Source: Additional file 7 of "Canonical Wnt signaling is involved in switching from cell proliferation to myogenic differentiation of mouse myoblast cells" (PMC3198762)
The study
The authors use C2C12 cells, a mouse myoblast line that can form myotubes in low serum, to test how different Wnt ligands and small-molecule inhibitors affect proliferation, differentiation and β-catenin signalling.

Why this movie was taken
It is one of four scratch-wound movies, each with cells transfected with a different plasmid (eGFP as control, Wnt3a, Wnt4 or Wnt5a). This one is the Wnt5a plasmid (HA-tagged, in pcDNA3.2). Two days after transfection, the monolayer in a 35 mm dish was scratched with a toothpick to clear a strip of cells. Single panel, phase contrast, no fluorescent marker, so transfected cells cannot be told apart from untransfected ones; in a related experiment about 10% of cells were transfected. Images were taken every 5 min for 16 h; the authors counted cells over the first 9 h. No scale is given. The file holds more frames than this interval implies, so the exact time per frame is unsure.

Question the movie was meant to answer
How do Wnt5a-transfected myoblasts migrate and proliferate after a scratch, and does this differ from control cells?

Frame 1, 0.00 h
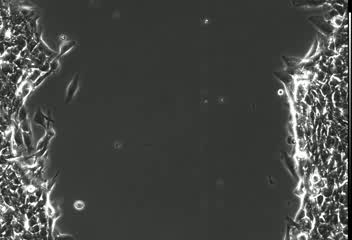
Two sheets of C2C12 myoblasts face each other across a strip cleared by the toothpick. These mononucleate muscle precursors adhere and crawl individually, with fairly loose contacts. In a crowded layer, neighbours restrict each other's protrusions; at a free edge, cells generally polarise through Rac- and Cdc42-driven actin assembly, extend lamellipodia and pull forward on new integrin adhesions. Division can also add cells to the gap. Wnt5a is secreted, so a transfected minority could influence untransfected neighbours. In other cells it often acts through Ror2 or Frizzled to alter polarity, Rho-family GTPases and calcium, usually without stabilising β-catenin. The experiment asks whether Wnt5a changes migration or proliferation, which only comparison with the eGFP control can answer.

The wound is still wide open, but its margins are already responding. Myoblasts along one edge are loosely arranged and spindle-shaped, and one elongated cell lies alone in the gap, either already migrated or left by the scratch. The opposite sheet is tightly packed behind a thick, phase-bright rim, probably where the scratch lifted or folded the layer, yet thin, flat cells already spread beyond it. The round, bright cells in the gap could be detached, dying or mitotic; one frame cannot distinguish these.

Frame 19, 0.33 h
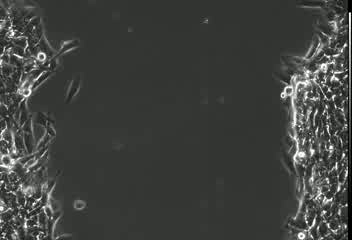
The myoblasts are mainly resettling after the scratch; neither front has clearly advanced. The thick rim of the packed sheet thins, breaks up and dims step by step, as expected if lifted or heaped cells are flattening and re-adhering, so less cell thickness bends the light. This probably means contracted cortex is relaxing while integrin adhesions rebuild, which gives cells the grip they need before they can pull forward. Cells elsewhere in both sheets also lose some brightness, so general flattening or a small focus change may add to the dimming.

Some cells change shape quickly. Beside that rim, a rounded cell appears within minutes next to the small round body already there, and another rounds up in the opposite sheet. Both could be entering mitosis, when adhesions are dismantled and the cortex stiffens, but retraction or death looks the same until daughters appear. Conversely, a round cell inside the packed sheet loses its bright outline, perhaps by respreading.

The isolated spindle cell and the round cell in the gap hold position, so both are probably attached. Nothing here is yet attributable to Wnt5a.

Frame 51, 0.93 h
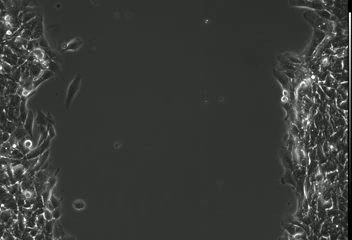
The myoblasts are dividing as well as resettling. In the looser sheet, a round cell near the edge pinches into two lobes by 0.63 h, and both then flatten back among their neighbours. That sequence fits cytokinesis by an actomyosin ring, with the daughters rebuilding adhesions. A second round cell deeper in that sheet also becomes paired and then loses its bright outline, probably another division, while a third has newly rounded by 0.84 h. So some of the earlier rounding was mitotic. These cells were probably already committed to division before the scratch, so this says little about Wnt5a.

The opposite sheet's rim breaks up and dims further, and the round cell within it flattens, while thin cells spread slightly past it. The small bright pair there does not respread, so division, blebbing and death all remain possible.

One edge myoblast loses its visible link to the looser sheet, probably by retracting its tail, which suits cells that crawl individually. The gap itself barely narrows.

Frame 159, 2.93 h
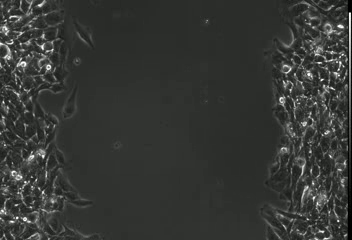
The myoblasts have moved from recovery to slow migration. Both fronts now advance modestly, by thin, flat edge cells and, in places, by elongated cells reaching into the gap. In the packed sheet, the thick rim is gone by about 1.9 h, before much of this advance, consistent with re-adhesion giving edge cells traction.

The round cell in the gap was alive: it turns lens-shaped, then spindle-shaped by 1.93 h, and joins the looser sheet pointing across the wound. It probably re-adhered, then built a Rac-driven front and a contractile rear. The edge myoblast that lost its link rounds, re-elongates along a new axis and, at about 1.7 h, parts from a small round body. That body was already attached to it in the first frame, so it is probably debris or a dying cell left by the scratch rather than something this cell shed or a daughter. The first isolated spindle cell drifts along the edge, so open space alone does not direct every cell inward.

Transient round pairs in the looser sheet suggest continuing divisions. At the opposite rim, one of the pair disappears, by respreading or detachment, while the other stays round.

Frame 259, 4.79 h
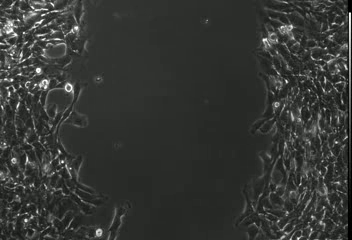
The myoblasts are closing the wound unevenly, through individual cells that reach out, make contact and let go. Both fronts advance most near one end of the strip, where elongated cells lead, while a deep notch in the looser sheet barely moves. Crawling edge cells explain this better than a uniformly pushing sheet.

The first isolated spindle cell, which had drifted along the edge, touches both sides of a bay by about 3.5 h, enclosing a cell-free hole. That hole stays open to 4.79 h, so bridging does not ensure filling; the bordering cells stretch along its rim, perhaps under tension. A second hole opens at 4.2–4.5 h where two cells had rounded, probably because rounding and neighbours' pulling broke weak contacts. The edge myoblast that had lost its link merges back with the looser sheet, and the former round cell goes on pointing across the wound from the sheet's edge.

Across the wound, cells fill a bay, and round cells become clustered pairs, suggesting division. The small round body in the gap jumps outward once, at about 3.5 h, then stops, suggesting passive displacement of a loosely attached fragment rather than crawling.

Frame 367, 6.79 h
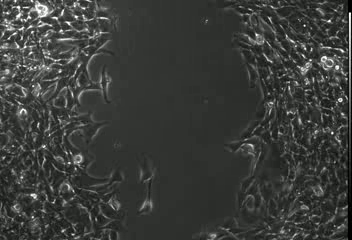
The myoblasts keep closing the gap at a nearly steady pace, about 6% of the field per hour and only slightly faster than before, while crawling and division both add cells at the margins. The two enclosed holes in the looser sheet shrink gradually and are nearly gone by 6.79 h. Bordering cells spread inward, so bridging delayed filling rather than preventing it. A round cell on one hole's rim becomes two-lobed by 5.12 h and then flattens there, so its daughters probably help fill it. At the opposite front, a cell rounds at 5.46 h, pairs by 5.79 h and respreads by 6.46 h, adding cells at the margin.

A leading group breaks from the looser sheet and ends as two fan-shaped fronts joined by a thin strand. It could be two linked cells or one stretched by opposing lamellipodia. Another edge cell reaches the small round body in the gap, and the two become one elongated profile lying along the wound, so capture is likely, though the body respreading as a cell is possible.

Concave edges between protruding cells suggest tension between adhesions. The packed sheet's central bay still lags.

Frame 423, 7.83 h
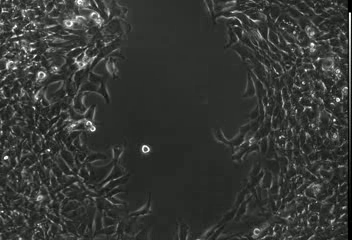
The myoblasts are dividing at the wound margin while the gap goes on narrowing at about the same rate as before, most clearly toward its ends. A spread leader of the looser sheet is round by 7.48 h and two-lobed by 7.83 h, so it probably gave up lamellipodium and grip to enter mitosis and is now in cytokinesis. Just behind the tip of the opposite sheet's protrusion, another cell rounds, pairs by 7.48 h and then starts to flatten. Division therefore pauses individual crawlers but adds cells where space is available.

The linked fan-shaped pair pulls apart: its strand thins, the inner cell compacts, and by 7.83 h it is round and the strand has gone. Two linked cells now look likelier, perhaps with one entering mitosis, although detachment or death is possible.

The earlier view that enclosed holes were simply filling needs correction: a hole enlarges again by 7.31 h and persists, so local tension can probably reverse closure. The elongated profile containing the small round body splits into two, weakening the capture explanation.

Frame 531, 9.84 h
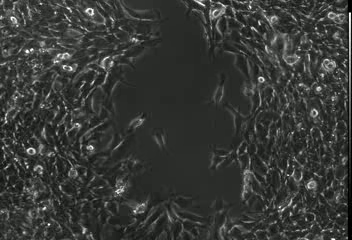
The myoblasts close the gap at an unchanged rate of about 5% of the field per hour, through crawling and visible divisions at its margins. The round cell in the gap was in mitosis: it is two-lobed by 8.17 h and flattens by 8.50 h, ruling out the detachment or death I had left open. Its two daughters then separate. One stays alone in the gap as a spindle, while the other settles by about 8.8 h against the looser sheet's leading cells, one of which crawls out alongside. Along the packed sheet's edge, several cells round, pair and respread, two within about 40 min from 9.17 h. Their mitotic cortex probably relaxes as adhesions rebuild beside free space.

The fronts meet at one end of the strip by about 9 h, where spindle cells fan into the gap. At the other end the gap is down to about a seventh of its starting width, and the middle lags. The looser sheet's hole and bay fill with broad, flat cells. The packed sheet's leader breaks away by 8.50 h but crawls mainly along the wound, so losing contact frees it without steering it across. In the eGFP control the fronts also meet at one place by about 9 h, so this pace is not specific to Wnt5a.

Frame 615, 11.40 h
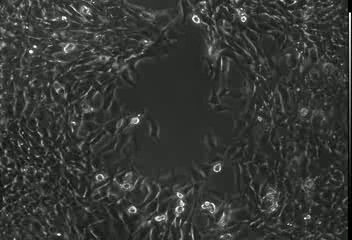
The myoblasts are turning the strip into an enclosed gap, with many visible divisions adding cells at its margins. By 11.40 h, elongated cells from the looser sheet appear to meet the opposite front at the end that was still converging, cutting off a small cell-free remnant. Meanwhile, the front at the already closed end advances as spindle cells fan inward.

Two cells on opposite margins round by 10.36 h, pair by 10.62 h and mostly flatten by 11.14 h. In the advancing fan, two more are round at 10.88 h and paired by 11.14 h. The looser sheet's elongated leader is round by 11.40 h, possibly entering mitosis. So many cells remain in cycle; myoblasts normally leave it before fusing, and no myotubes are evident.

The one daughter isolated in the gap shortens, then lengthens again, but barely moves, perhaps because its protrusions lack sustained polarity. The leader beside it, still trailing a tail to the looser sheet, stretches much further. Closure therefore depends mainly on the surrounding cells crawling and dividing.

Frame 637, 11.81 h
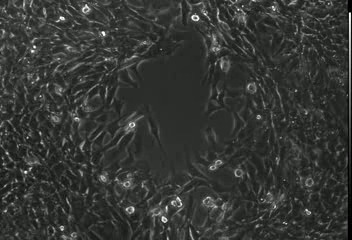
The myoblasts are in a burst of division around the gap, while the fronts themselves advance only slightly. On the packed sheet's side, the round margin cell elongates at 11.53 h and is two-lobed by 11.60 h, consistent with anaphase elongation and then ring constriction; its daughters are still round at 11.81 h, so re-adhesion takes longer than cleavage. The rounded leader of the looser sheet becomes two-lobed by 11.68 h, making mitosis likelier, though the second lobe then dims. In the advancing fan, some rounded cells flatten. Two or three previously spread cells in the packed sheet newly round up, probably entering mitosis, so shape change keeps loosening and rebuilding the margin.

The cell isolated in the gap extends a long, thin process toward the fan, while its other end comes to lie against the leader's tip. That weakens my suggestion that it lacks sustained polarity: the cell can polarise even while its body barely moves, perhaps because adhesion at the tip is too weak to pull it forward.

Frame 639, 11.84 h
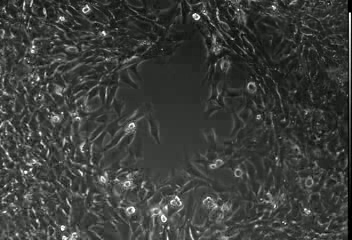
The myoblasts hold essentially the same arrangement over this single imaging step of a few minutes: neither front advances measurably, as expected for cells whose crawling only shows over tens of minutes. The recently divided pair at the packed sheet's margin stays rounded and together, and the newly rounded cells in that sheet have not visibly cleaved. They are probably still before anaphase, if they are in mitosis at all. Much of the looser sheet and the fan become brighter, while part of the packed sheet darkens, yet the cells keep their positions. So the lighting across the dish has changed; this is not rounding or contraction.

The cell isolated in the gap looks shorter, and its long process toward the fan is no longer resolved. The same process dropped out at about 11.7 h in a blurred image and was back within minutes, so faint detail has probably been lost again. This does not show retraction and leaves the view that the cell had polarised intact.

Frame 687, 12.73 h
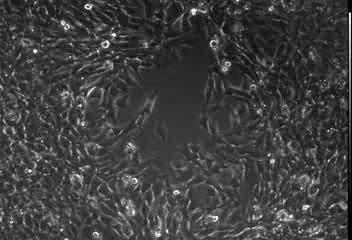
The myoblasts are shrinking the enclosed gap from several sides, with the fan advancing most clearly while divisions continue around it. Spindle and flat cells of the fan reach into space that was clear at 11.84 h, and the packed sheet's margin moves less. The cell isolated in the gap now appears linked to the looser sheet by a long diagonal cell or chain. The rounded leader's bright bodies flatten along this line by about 12.2 h, so its daughters probably form part of it. Neighbours have thus reached the isolated cell, perhaps supplying new contacts for traction, and its process toward the fan is seen again early in this interval.

Behind that sheet's edge, one cell is round by 12.14 h, two-lobed by 12.44 h and spreading by 12.58 h, so division can interrupt attachment only briefly. Near the fan, a cell already round at 11.84 h pairs and then flattens, which supports mitosis for at least some of the cells I had left uncertain. At the packed sheet's margin, another elongates by 12.44 h and is clearly paired by 12.73 h, while a neighbour newly rounds. Proliferation therefore continues even as free space runs out; crediting it to Wnt5a would need division counts against the control.

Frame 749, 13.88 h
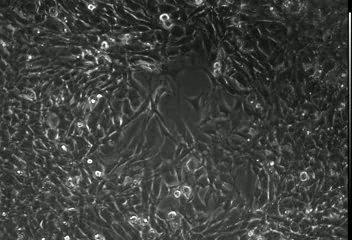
The myoblasts have nearly closed the wound, leaving a small cell-free pocket, about 2% of the field, that crawling cells enter from several sides. The fan advances, packed-sheet cells reach inward, and a branched bridge forms where the diagonal chain from the looser sheet meets the formerly isolated cell. The chain is one branch; the isolated cell probably forms the other, which is clear by 12.92 h and appears to meet the far margin by 13.31 h, in the direction its process had taken. Its long, straight arms suggest actomyosin tension held by adhesions at their ends. Thin cells occupy the space between them, though the sharper last image exaggerates how suddenly they appear. The isolated cell therefore helps close the gap, more than I allowed when it barely moved.

Division continues: a large cell at the end of the strip opposite the fan is round by 12.92 h, two-lobed by 13.31 h and still rounded as a pair at 13.88 h. At the packed margin, the earlier pair respreads while another cell rounds by 13.49 h and pairs by 13.88 h. Behind the bridge, a cell that had rounded leaves a small compact body that fades by about 13.2 h, so it may have died, detached or finally spread.

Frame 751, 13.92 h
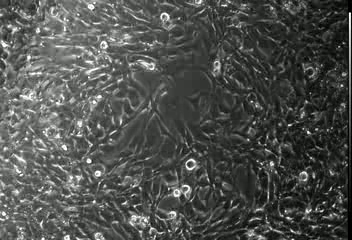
The myoblasts barely move over this single imaging step of a few minutes. The cell-free pocket keeps its outline and the branched bridge its straight arms, as expected when crawling shows only over tens of minutes. The strong brightening across the looser sheet, with darkening in part of the packed sheet, is a change in lighting, since cells that can still be followed keep their positions; it is not contraction.

The one clear change is that cells are still rounding up. Near the foot of the bridge's branch to the far margin, a cell with a broad, angular outline is now a large, bright sphere beside a pair that had just become distinct. Another round cell becomes clearer deep in the packed sheet. Both are probably entering mitosis, releasing adhesions while cortical actomyosin stiffens, but only daughters would confirm it. Rounding usually takes longer than this, so the new lighting may exaggerate its speed. The pair at the packed margin has not respread. Fine detail inside the pocket is lost here, so a small cell seen there cannot be judged to have retracted.

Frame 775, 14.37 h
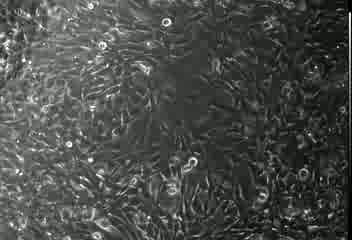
The large sphere near the foot of the bridge was in mitosis. It stays round until 14.22 h, elongates by 14.29 h and is two-lobed by 14.37 h, so after at least 18 min of rounding, cleavage takes only minutes. This fits a wait until chromosomes are aligned, followed by rapid anaphase and actomyosin ring constriction. The pair beside it has reached the next stage: its daughters stay compact until 14.14 h, then lose their smooth, bright outline and spread irregular edges by 14.29 h, probably as the cortex softens and adhesions rebuild. The pair at the packed margin also dims and seems to be flattening.

The pocket closes little. A small cell or process is seen within it again from 14.00 h, and curved edges there by 14.22–14.29 h suggest thin spreading cells, so some apparently empty space is probably occupied. The bridge keeps its straight arms through 14.29 h; its apparent loss at 14.37 h coincides with blocky image degradation and does not show that the cells let go.

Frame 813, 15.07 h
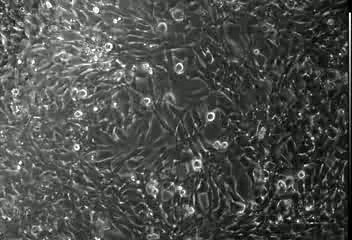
The myoblasts have largely covered the pocket with broad, flat cells. Curved edges spanning it from 14.48 h persist, and only small possibly bare areas remain. Most were probably present but unresolved at 14.37 h, so this is not sudden closure. Dark, straight lines still converge on the hub, consistent with retained tension.

Crowding has not yet stopped division. Near the pocket, one cell is round by 14.83 h, elongates by 14.96 h and is paired by 15.07 h; others beside it round up. In the looser sheet, another pairs by 14.96 h. The cleaved sphere at the bridge's foot keeps two lobes to 14.72 h, then only one bright body is clear; a daughter may have spread.

A cell in the looser sheet is probably dying: small bright bodies accumulate there from 14.83 h, resembling apoptotic fragmentation. A neighbour stays round throughout without cleaving, suggesting slow mitosis or poor attachment. No myotubes are evident, and neither division nor death can be credited to Wnt5a here.

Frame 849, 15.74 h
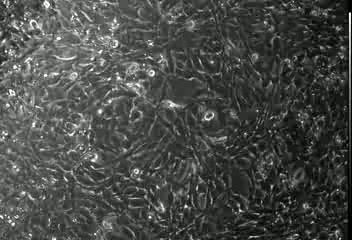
The myoblasts are completing a wave of divisions in a wound that is now almost entirely covered. Beside the hub of the former bridge, a partly rounded cell becomes a sphere by 15.18 h, elongates by 15.41 h, is two-lobed by 15.52 h and by 15.74 h lies as a low, still bright streak along the hub, so its daughters are only starting to spread. A neighbour in the looser sheet rounds by about 15.41–15.52 h, pairs by 15.63 h and loses its bright outline by 15.74 h, though the last image is blurred. If that loss is real, nearby free substrate and intact adhesive sites probably let its daughters regrip quickly.

Respreading speed varies, though: another cell cleaves by 15.29 h but its daughters are still compact at 15.74 h, while the older pair near it flattens into a band. Fewer round cells remain by 15.63 h, before the final image blurs, so respreading outpaces new rounding; crowding could be slowing mitotic entry, but so brief a dip cannot show that.

The persistently round cell beside the fragmenting one still has not cleaved, making ordinary mitosis less likely. Smooth-edged pale patches persist, either very flat cells or the last bare substrate.

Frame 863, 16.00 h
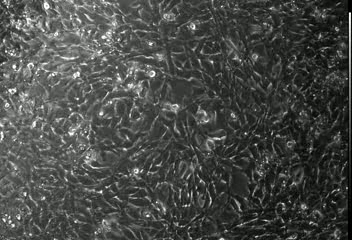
The myoblasts end the recording as a nearly continuous layer that is still dividing. The daughters that had stayed compact now respread: their smooth, bright outline breaks by 15.87 h and becomes irregular by 15.96 h, at least 40 min after cleavage. Their cortex is probably softening as adhesions rebuild, so the delay was not failure to recover. The pair beside the former hub is again resolved as two bright bodies, so it too is slow to spread.

In the looser sheet, a cell round until 15.87 h is lobed by 15.96 h, fitting cleavage, although blebbing is possible. A pair becomes distinct near the originally closed end, and a round cell appears in the packed sheet. These weaken my suggestion that crowding was slowing mitotic entry, though the sharper image also reveals more cells.

The persistently round cell beside the fragmenting one is never seen to cleave, and its smooth outline is no longer distinct among the small bright bodies, so it may be fragmenting as well. Two smooth pale patches remain, so complete closure cannot be claimed. Crawling and division together covered the strip, without visible myotubes. The eGFP control's strip is also almost covered by about 14 h, so nothing in this outcome points to Wnt5a.

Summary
C2C12 myoblasts closed a scratch by crawling as loosely connected individuals, while divisions added cells at the margins. In the first hour the packed sheet's lifted rim began to flatten, probably as adhesions rebuilt, and the fronts barely moved. Closure then picked up, and from about 3 to 11 h the bare area shrank at a nearly steady 5–6% of the field per hour. Thin edge cells and elongated leaders advanced unevenly, some making and breaking contacts and enclosing holes. The fronts met at one end by about 9 h and apparently at the other by 11.40 h, leaving an enclosed gap. A leader of the looser sheet and a daughter cell isolated in the gap joined into a branched bridge by 13.31 h, and flat cells covered most of the pocket by about 15 h. Throughout, cells rounded up, cleaved and respread, which fits mitotic loss and recovery of adhesion. At 16.00 h the layer was nearly continuous, with small pale patches unresolved. No myotubes were evident. Times are approximate: the file holds about 288 distinct images, which would span 24 h at the stated 5 min, so real durations could be up to half as long again.

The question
The movie answers the question partly. The culture containing Wnt5a-transfected myoblasts migrates from both sides and divides throughout, as in the pair at the packed margin at 11.81 h and the sphere at 13.92 h that had cleaved by 14.37 h. Set beside the eGFP control, its closure looks the same. Bare area fell from 64% to 29% of the field by 8 h, against 62% to 31% in the control; between 3 and 8 h the rates were about 5.8% and 5.6% of the field per hour. In both, the fronts first met at about 9 h, and little bare area was left by 14 h. The Wnt4 movie closed more slowly (about 4.2% per hour, from a wider scratch), and Wnt3a at 5.6% per hour from a narrower one. These are single fields with different scratches, so a small effect cannot be excluded. Division rates were not reliably counted, so proliferation cannot be compared. Transfected cells cannot be identified, so direct and secreted effects are inseparable, and crawling and division both fill the gap.

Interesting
First, holes enclosed by bridging cells shrank, and one re-enlarged by about 7.31 h before filling. Tension along the rim may compete with spreading. The re-enlargement is fairly clear, the cause a guess. Laser-cutting the rim, or mild myosin inhibition with blebbistatin, would test it.

Second, a cell dividing in the gap (8.17 h) left one daughter that stayed isolated and barely moved. It extended a process toward the fan by 11.81 h, was reached by a leader of the looser sheet, and then probably formed an arm of the bridge (12.92–13.31 h). Isolated cells may need neighbours' contact or pull to move persistently. I have fairly good confidence in the sequence, low in the mechanism. Nuclear tracking, traction force microscopy and N-cadherin blocking would help.

Third, some daughters respread within about 10–20 min of cleavage (as at 12.44–12.58 h), while others took at least 40 min (15.29–15.96 h). In other cells, focal adhesions are dismantled at mitotic entry (PMC9106588), so local free substrate or retained adhesion sites may set how fast they are rebuilt. I am confident that the delay varied, but not why. Labelling paxillin and histone, then comparing respreading times at measured local densities on patterned substrates, would test this.

